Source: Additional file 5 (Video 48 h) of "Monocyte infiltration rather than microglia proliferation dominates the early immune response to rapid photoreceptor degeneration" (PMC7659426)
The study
The authors use Arrestin-1 knockout mice, raised in darkness, in which ordinary room-level light (75–200 lx) triggers degeneration of the photoreceptors. They ask how resident microglia and blood-derived monocytes each take part in the immune response.

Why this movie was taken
It is one of a series filmed before light exposure and after 24 h and 48 h of continuous light; this is the 48 h recording, of the same vessel region as the earlier ones. The retina of a living, isoflurane-anaesthetised adult Arr1−/− CCR2+/rfp mouse was imaged through the pupil by scanning laser ophthalmoscopy. RFP is expressed from the CCR2 locus and is used to mark monocytes (pseudocoloured red). Single fluorescence panel; vessels are not separately labelled. The stated field for such recordings is about 457–556 µm, with acquisition at 1.5 frames per second. The printed clock runs from 0 to 502.4 s. No scale bar is seen in the frames shown.

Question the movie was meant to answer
Where are the RFP+ cells in the retina at this time point, and do they move, and how?

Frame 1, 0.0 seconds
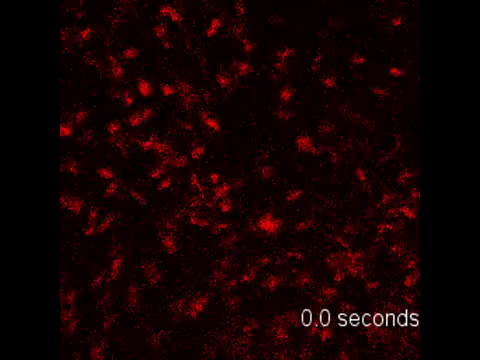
The retina here is losing its photoreceptors. Without arrestin-1, light-activated rhodopsin is not shut off properly, so phototransduction stays on, and in these dark-reared mice room light becomes toxic to rods. In other retinal injuries, stressed photoreceptors and responding microglia and Müller glia raise chemokines such as CCL2, which draw CCR2+ monocytes from the blood. These cells normally circulate in the bloodstream and are scarce in healthy retinal tissue behind the blood–retina barrier. RFP from the CCR2 locus marks them, although some T and NK cells also express CCR2.

After 48 h of light, the RFP+ population is large: roughly 90 separate bodies lie across the whole field, some touching or in short chains. In the 24 h recording of this region most bright cells instead lined one diagonal vessel. The present scatter therefore suggests that many cells have since left vessels and entered tissue, as reported for this mutant at 48 h (PMC6425014). Vessels are unlabelled and capillaries could still hold some cells. Many bodies are compact, others elongated, as expected of monocytes that are squeezing or crawling, though the eye's optics blur fine processes. The larger bright patches are probably several cells together or one spread cell. One frame cannot show motility; the coming minutes will test whether cells flow, crawl or stay put.

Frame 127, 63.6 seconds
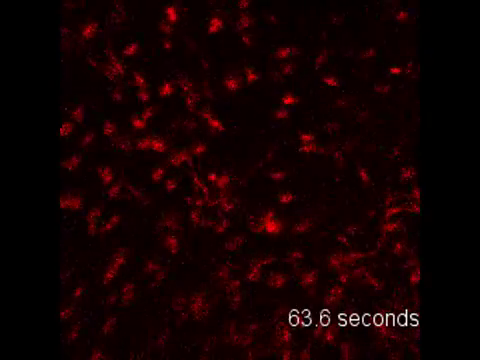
Two kinds of movement run side by side: some RFP+ cells travel fast through one large vessel, while cells outside it crawl or stay put. Compact bodies flash up briefly along a diagonal band about 30–40 µm wide, from the upper left past the centre. Several can be followed for 5–7 s, all heading down the same way at roughly 30 µm/s. In mouse muscle venules blood runs near 1 mm/s and leukocytes rolling on P-selectin near 33 µm/s (PMC3102115), so these are probably monocytes rolling along a venule wall. Their path reveals the vessel that no label shows. Only about 15 of some 90 lasting cells lie along it, no denser than elsewhere, so most are outside this vessel.

Away from the stream, about two thirds of the cells move less than 4 µm in this minute, while a few creep 10–15 µm. Just right of centre, one cell flattens into a spindle and moves about 14 µm left as its neighbour moves about 12 µm right. Opposite headings cannot be eye drift and fit actin-driven amoeboid crawling. A compact cell in the upper left stretches and then appears as two parts, either a deforming cell or two cells separating. Thin RFP+ strands at the right and left of centre are probably protrusions or elongated cells, possibly guided by capillaries.

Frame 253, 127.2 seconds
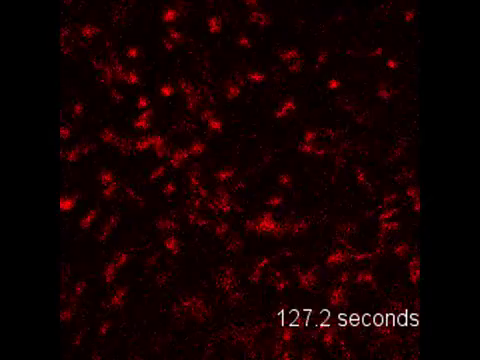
The RFP+ cells outside the large vessel go on crawling, each on its own path, while rolling cells keep passing through it in one direction. Bodies still flash along the diagonal band at a rate like that of the first minute, and those that can be followed cross at tens of micrometres per second, hundreds of times faster than the crawlers. Just right of centre, two neighbours keep moving in opposite directions: the upper one creeps about 14 µm toward the right, while the lower one, the former spindle, moves about 10 µm left. With no shared heading visible, this looks more like local search than migration up one strong chemokine gradient, though a minute is too short to exclude a slow bias.

Compact and elongated forms are phases of the same cells. A long cell above and left of centre shortens into a compact body over the second half of the interval, and a spindle in the upper right rounds up early, as expected when actomyosin contraction retracts a trailing end. The adjoining pair higher up gradually draws together into one oblique shape, through contact or overlap in depth. Most other cells stay within about a cell length, and the strand at the right persists, probably an adherent cell or capillary path.

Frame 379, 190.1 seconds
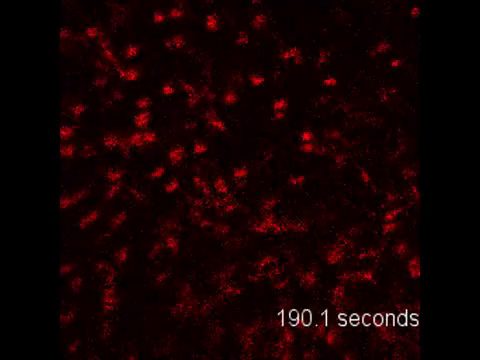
Some RFP+ cells outside the vessel are now crawling persistently while many neighbours stay put, so motility differs from cell to cell. The upper cell just right of centre keeps its earlier rightward heading for about another 11 µm, and a cell left of it covers about 15 µm the same way, both in fairly steady steps. These two may share a path, such as a tissue track, or a local cue. Their speed, about 11–15 µm/min, is a little above the 9–10 µm/min of monocytes patrolling healthy capillaries elsewhere (PMC8485030), so speed alone does not reveal their compartment.

Rolling cells do not all keep one pace. Between about 134 and 145 seconds one slows to about 4 µm/s as it passes the bright central cluster, which lies on the vessel's path, and then moves on. Slow rolling usually means stronger integrin or selectin contact, so the wall may be more adhesive there. The cluster then loses about a quarter of its signal after about 165 seconds, as if a cell left or spread.

The oblique pair separates into two bodies again and becomes upright, so they were touching or overlapping rather than fusing. Near the top, one compact signal widens, then resolves into two by about 169 seconds; two overlapping cells parting is likelier than such rapid division.

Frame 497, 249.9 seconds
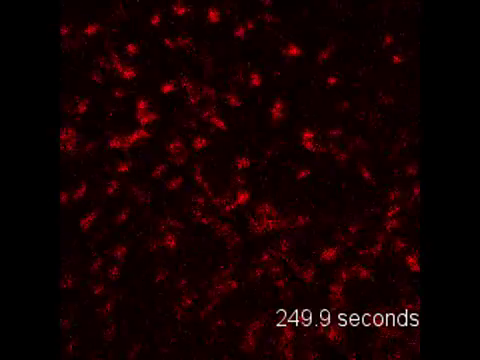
The RFP+ cells outside the vessel keep crawling, and several now seem to probe their surroundings without travelling far. In the upper left, a drawn-out cell shortens to a compact body by about 210 seconds, then re-extends along nearly the same slant by 230 seconds. That fits a cycle of protrusion and contraction, perhaps along a fixed track such as a capillary or glial process.

The two earlier crawlers near the centre each advance about 11 µm. One turns almost perpendicular to its rightward path and the other bends obliquely the same way, while neighbours hold place. A straight shared track now looks less likely, though a common cue remains possible.

Contacts also change. Two stacked cells left of centre join into a column, and the lower one then broadens sideways. The adjoining pair higher up closes again, supporting repeated touching or overlap. Below the column, a thin strand about 40 µm long keeps its place and signal, as it has from the start, so it is probably one stretched adherent cell.

Rolling cells go on crossing the large vessel at about 30 µm/s. The bright body at the strand's lower end near 250 seconds is gone within a second or two and lies on their path, so it is probably one of them, and such arrivals help make the central cluster flicker.

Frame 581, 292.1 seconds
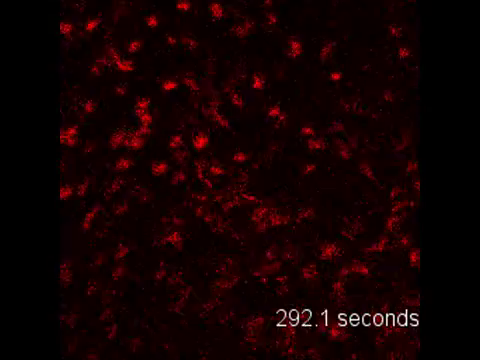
RFP+ cells keep rolling through the large vessel while those outside it mainly remodel. Beside the persistent thin strand, bright bodies appear and vanish at the vessel's path: one at 250 seconds, a compact pair near 257, another near 292. The 257-second arrival can be followed for about 6 s down the vessel at roughly 26 µm/s, so these are passing cells rather than changes of focus. The very flat dash at 285 seconds is probably a faster cell caught on only a few scan lines. Rolling and faster transport would be expected together in a venule whose wall still displays adhesion molecules, the step that precedes monocyte exit.

Outside the vessel few cells travel: only about one in sixteen covers more than 8 µm. The column of cells extends down to meet the elongated cell below by about 271 seconds; that lower signal then gathers into two rounded parts. Just right of centre, the lower of a stacked pair spreads sideways. The strand persists throughout, favouring an adherent cell over a passing one.

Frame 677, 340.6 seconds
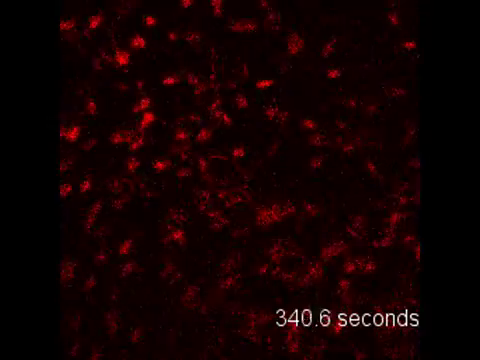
Rolling through the large vessel becomes busier while crawling stays modest. Bright bodies flash along its path at about 70 per minute, against 30–45 for most of the recording so far. Cells outside it grow no brighter, so better focus does not explain the rise; more monocytes are probably arriving or slowing enough to be seen. The compact body left of centre at 300 seconds and the extra signal at 332 both lie on this route and last a second or two. In the lower left, bodies also run along a much thinner path between about 299 and 321 seconds, a probable small branch.

On the right side, a thin curved trail linking several RFP+ spots keeps nearly the same signal throughout, so it is more likely a stretched cell or a chain of adherent cells than a capillary filling and emptying.

The adherent cells move less. One below the column creeps about 10 µm, and one near the upper right edge advances about 15 µm while its neighbour shifts only about 6 µm the same way. The slanted upper-left cell stays stretched until 332 seconds, then gathers into a compact body, another probable actomyosin contraction. The column's upper two cells separate, so they were touching rather than merged.

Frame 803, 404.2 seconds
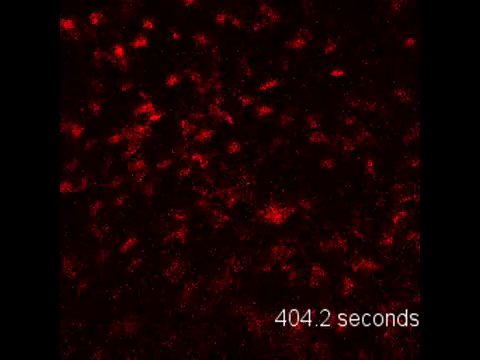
Passage through the large vessel peaks here, at nearly 90 bright bodies per minute, about twice the rate of the first minutes. One RFP+ cell can be followed for 12 s, from 373 to 385 seconds, over about 350 µm at 28 µm/s, a typical rolling speed. The bodies that appear beside the strand at about 373 and 383 seconds are probably others of this stream. Against the flow, a bright upper-left cell lying on the vessel's path edges about 9 µm upstream, as an adherent crawling cell could do, although it might sit above or below the vessel.

Outside, crawling has no collective heading. Right of centre, one cell creeps steadily about 16 µm to the right, while another nearer the centre holds still until about 373 seconds and then moves roughly 8 µm the opposite way and upward. Individual pauses and starts like these suggest each cell regulates its own polarity and adhesion.

Left of the centre, the stretched strand cell gathers: by about 352 seconds a bright body sits at its upper end while the rest of the strand pales, which fits a retracting tail. Near the upper edge, several lasting cells edge into a curved chain. The left column's top two cells regain contact, now lying side by side obliquely.

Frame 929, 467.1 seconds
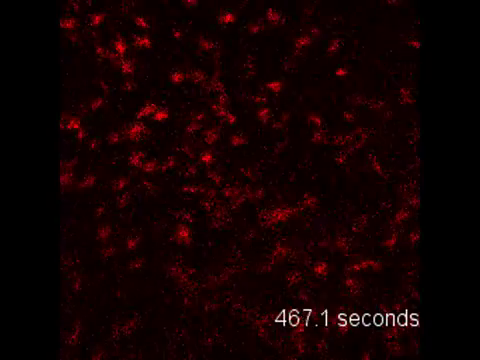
The adherent RFP+ cells keep alternating between short crawls and contraction, while rolling through the large vessel falls back to about 30 bright bodies per minute. Rolling cells slow beside the bright central cluster: one creeps past at only a few µm/s at about 423–430 seconds, and another slows there at about 454–461 before moving on. The body and trail beside the cluster at 457 belong to this arrival. Repeated braking at one place suggests that the wall there is more adhesive, or that cells already stuck there obstruct the stream.

Near the centre, one compact cell holds still until about 425 seconds, creeps roughly 10 µm toward the upper edge, then pauses. Its lower-left neighbour, the former strand cell, gathers into a compact body by about 446 and stays put, so shape change does not always produce travel. In the upper left, a stretching cell resolves into a bright body and a fainter one, probably overlapping cells separating; two near the upper edge close into one bright signal.

The thin trail about 90 µm long, above and left of centre, holds a steady signal, so it looks like stretched or chained adherent cells rather than a route that fills and empties.

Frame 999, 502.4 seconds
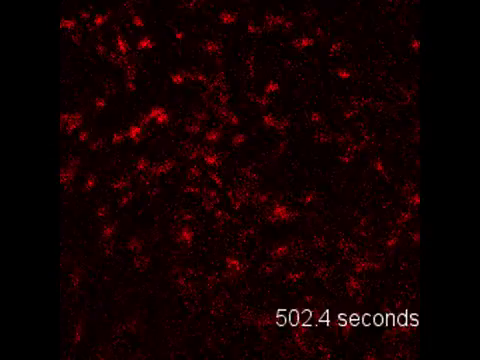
Over the last 35 seconds the RFP+ cells outside the vessel mostly adhere and remodel, with little net travel: half move less than 2 µm. Left of centre, the top pair of the old column draws together by only about 5 µm. By about 491 seconds, signal bridges this pair to the cell below and its left neighbour, making a chain about 85 µm long, probably of contacting cells.

Rolling continues at much the same rate as in the previous minute, and some cells are slow: two followed near and below the central cluster move at about 15 µm/s. The bodies that appear or vanish within a second along this path are probably part of the stream. The trail above and left of centre stays as it was. In the upper left, the lower body fades to a thin trail while the upper stays bright, either two crawlers separating or one cell leaving its tail behind.

After 48 h of light, then, the movie shows abundant RFP+ cells: most are outside the one large vessel that the stream reveals, where they crawl or reshape, while others still roll through it. It cannot show whether each remaining cell is in tissue or in an unlabelled capillary.

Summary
Without arrestin-1, light-activated rhodopsin is not properly quenched, so room light injures rods. In other injuries, chemokines such as CCL2 then recruit CCR2+ monocytes. After 48 h of light, roughly 90–110 RFP+ bodies occupy the field, and two populations behave differently.

From the first seconds to the end, some cells travel one way along a diagonal vessel about 30–40 µm wide, at about 20–40 µm/s (median near 29). That is far slower than blood and close to leukocyte rolling in mouse muscle venules (33 µm/s, PMC3102115), so they are probably rolling on a venule wall. Their traffic about doubles at roughly 290–404 s, then falls back.

Most lasting cells lie outside this vessel. After allowing for a slow eye or tissue drift of about 25 µm, most of it after 190 s, those followed for four minutes or more end a median of 9 µm from where they began. About one in five moves over 30 µm, and the farthest goes about 95 µm at 11 µm/min. Cells alternate compact and stretched forms, touch and part, as expected of actomyosin-driven amoeboid motility.

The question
The movie answers much of it. RFP+ cells are spread across the imaged area and are no denser along the large vessel than elsewhere (about 15 of 93 at the start). At 24 h most lined a vessel running the same way, and at 0 h only faint signal was seen, so the three recordings together support adhesion first and exit later. Published work on this mutant also reports RFP+ cells in the retinal parenchyma at 48 h (PMC6425014). They move in three ways: rolling in the vessel (for example 257–263 and 373–385 s), crawling in individual directions (0–190 and 340–467 s), and reshaping in place. I see no collective migration toward one target. The movie does not show retinal layer, since there is one image plane, and it catches no cell crossing a vessel wall. A given lasting cell could still be in an unlabelled capillary.

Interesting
First, rolling continues after many cells have already spread. Perhaps the venule wall still displays selectins and chemokines, so recruitment is still under way at 48 h. I am confident of the slow one-way traffic, moderately so that it is rolling. Angiography with selectin-blocking antibody would test it: true rolling should be greatly reduced.

Second, rolling cells brake at the bright central cluster, which lies on the vessel's path (about 134–145, 423–430 and 454–461 s). It could be an adhesive patch, a branch point or an exit site. Confidence is moderate that braking recurs there, low on the cause; registered OCT, angiography and histology could distinguish these.

Third, motile and nearly stationary RFP+ cells lie side by side outside the vessel. They may differ in adhesion, maturation toward macrophages, compartment or identity, since some T and NK cells express CCR2. I am confident that behaviour differs, but not why. Staining the same cells for Ly6C, F4/80 and CD3 would help.

